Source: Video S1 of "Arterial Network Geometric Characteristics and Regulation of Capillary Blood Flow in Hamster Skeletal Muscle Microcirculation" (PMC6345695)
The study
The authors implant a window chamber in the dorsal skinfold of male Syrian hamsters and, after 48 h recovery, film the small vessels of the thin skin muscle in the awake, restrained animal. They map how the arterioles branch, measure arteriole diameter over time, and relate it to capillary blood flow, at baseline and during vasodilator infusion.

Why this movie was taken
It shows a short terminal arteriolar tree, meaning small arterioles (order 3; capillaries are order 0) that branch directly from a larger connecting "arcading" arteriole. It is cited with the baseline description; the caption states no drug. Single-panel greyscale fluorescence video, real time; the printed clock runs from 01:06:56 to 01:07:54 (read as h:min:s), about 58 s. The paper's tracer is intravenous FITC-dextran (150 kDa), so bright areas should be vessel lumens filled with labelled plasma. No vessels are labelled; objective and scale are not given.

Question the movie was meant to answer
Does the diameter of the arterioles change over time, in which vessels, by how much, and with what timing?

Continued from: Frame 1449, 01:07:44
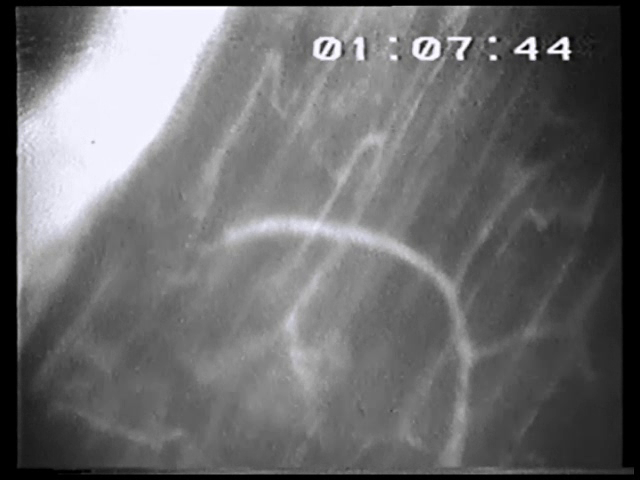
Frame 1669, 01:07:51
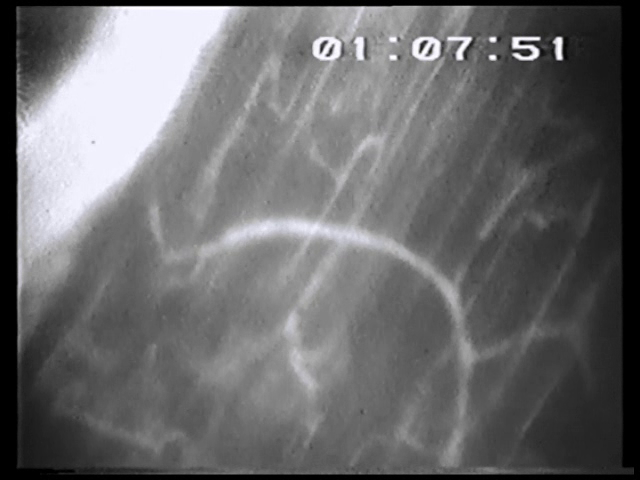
The inlet of the terminal tree goes through another full cycle, reopening after the 07:44 closure and nearly shutting again by 07:51. While the inlet is still shut, marks in the outer trunk, probably red cells and plasma gaps, stop and then drift back toward the inlet by about three trunk widths. Pressure in the isolated trunk has probably fallen below that of connected vessels downstream; where the returning blood goes is not resolved.

The stem and first segment reappear as thin threads late in 07:45, while the descending branch is still empty. By 07:47 all three are wide open. The descending branch then slims and dims by 07:49 with the stem still broad, and is lost below the bend by 07:50 as the stem and first segment shrink to threads. The branch therefore closes first and refills last, so its smooth muscle probably contracts earlier and holds tone longer. Lower pressure past the bend may also make it easier to shut and slower to refill.

This near-closure, about seven seconds after the last, further supports the 6–8-second rhythm of probably coupled calcium oscillations. The mid-trunk widens and dims while the inlet is open, then slims and brightens, as expected if it passively follows pressure and red-cell inflow. Its marks again slow to a halt near 07:51.

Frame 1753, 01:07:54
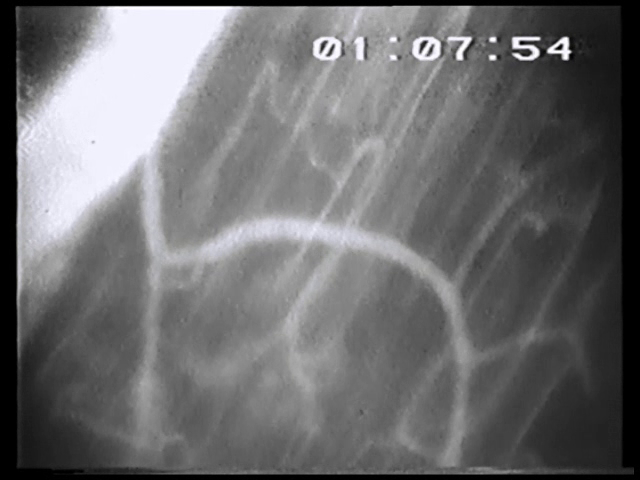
The inlet of the terminal tree relaxes again, completing the last cycle of the film. Just before it opens, marks in the outer trunk drift back toward the inlet, so flow has again reversed behind the nearly shut stem. The stem refills from the large vessel by early 07:52, while the first segment past the bend is still slim and the descending branch is only a faint, broken column. All three are continuous later in that second and wide by 07:53. The branch again recovers last, supporting its longer-held tone, although low pressure beyond the bend could also delay it.

A dim front then runs along the trunk from inlet to far end in about 0.2 s, and the trunk widens behind it, repeating the 07:18 sequence. This fits red cells and pressure returning through the reopened inlet, with the trunk responding passively.

By 07:54 the descending branch has slimmed just below the bend, while its lower part stays broad and the stem remains open. Its smooth muscle is probably starting the next contraction, though the film ends before that can be tested. Minima near 07:09, 07:17, 07:24, 07:31, 07:38, 07:45 and 07:51 show recurrent vasomotion every 6–8 seconds, strongest at the inlet and descending branch.

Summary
Smooth muscle at the inlet of a terminal arteriolar tree repeatedly closes and reopens the path from a larger vessel, probably the arcading arteriole. The stem and first segment past its bend are narrow at 06:56, wider by 06:59 and slightly narrower by 07:03. Minima then follow near 07:09, 07:17, 07:24, 07:31, 07:38, 07:45 and 07:51, with wide lumens between them, as at 07:19 and 07:35. Three squeezes, near 07:31, 07:38 and 07:45, leave no visible stem lumen for over a second each. The inlet is open again at 07:54.

This is vasomotion, which in other vessels is thought to arise from smooth muscle calcium oscillations coordinated through gap junctions [PMC13198173]; that mechanism is my inference here. The squeezes control flow into the trunk. As the inlet opens, a dim front, probably returning red cells, runs outward along the trunk. As it shuts, marks in the trunk slow, stop and in five cycles drift back toward the inlet. The trunk stays filled, slimming at closure and widening on reopening, probably passively. Breathing or muscle twitches also shift the tissue, so the brief loss of the first segment at 07:15 was probably defocus.

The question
Yes: diameter changes over time in the stem, first segment and descending branch. The movie answers clearly for these vessels, but only partly overall. The stem is about 1.6 times as wide at 07:35 as at 06:56, and ranges from wide open to no visible lumen. Seven minima from 07:09 to 07:51 give a mean period near 7 seconds, about eight to nine cycles per minute. The trunk narrows less, by roughly a quarter to a third in the deepest closures. The large vessel shows no change in step with the cycle, but saturation and cropping limit this. Without a scale, absolute diameters are unavailable, and one minute cannot show long-term stability or the cause.

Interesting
The descending branch narrows before the stem in most cycles, clearly by about half a second to a second at 07:24, 07:30, 07:43 and 07:50, and usually refills last. It may contain a pacemaker, or low pressure may favour its closure. In the heated bat wing the upstream vessels led instead [PMC13198173]. I am fairly sure of the order and unsure of the cause. Calcium imaging with gap-junction block would test this.

The trunk turns bright while the inlet is narrow but not yet shut, then dims as a front moves from inlet to far end in about 0.2–0.3 s. A narrowed inlet probably admits plasma and few red cells, so vasomotion could pulse capillary haematocrit. I am moderately sure, because focus does not travel along a vessel. Labelled red cells, imaged with FITC-dextran, would show it.

Flow in the trunk reverses for about half a second to a second near 07:24, 07:31, 07:38, 07:45 and 07:51. Downstream vessels fed from elsewhere may hold higher pressure than the isolated trunk. I am fairly sure of the reversal and unsure of its source. Tracking red cells in the connected vessels, with micropressure in the trunk, would separate the possibilities.

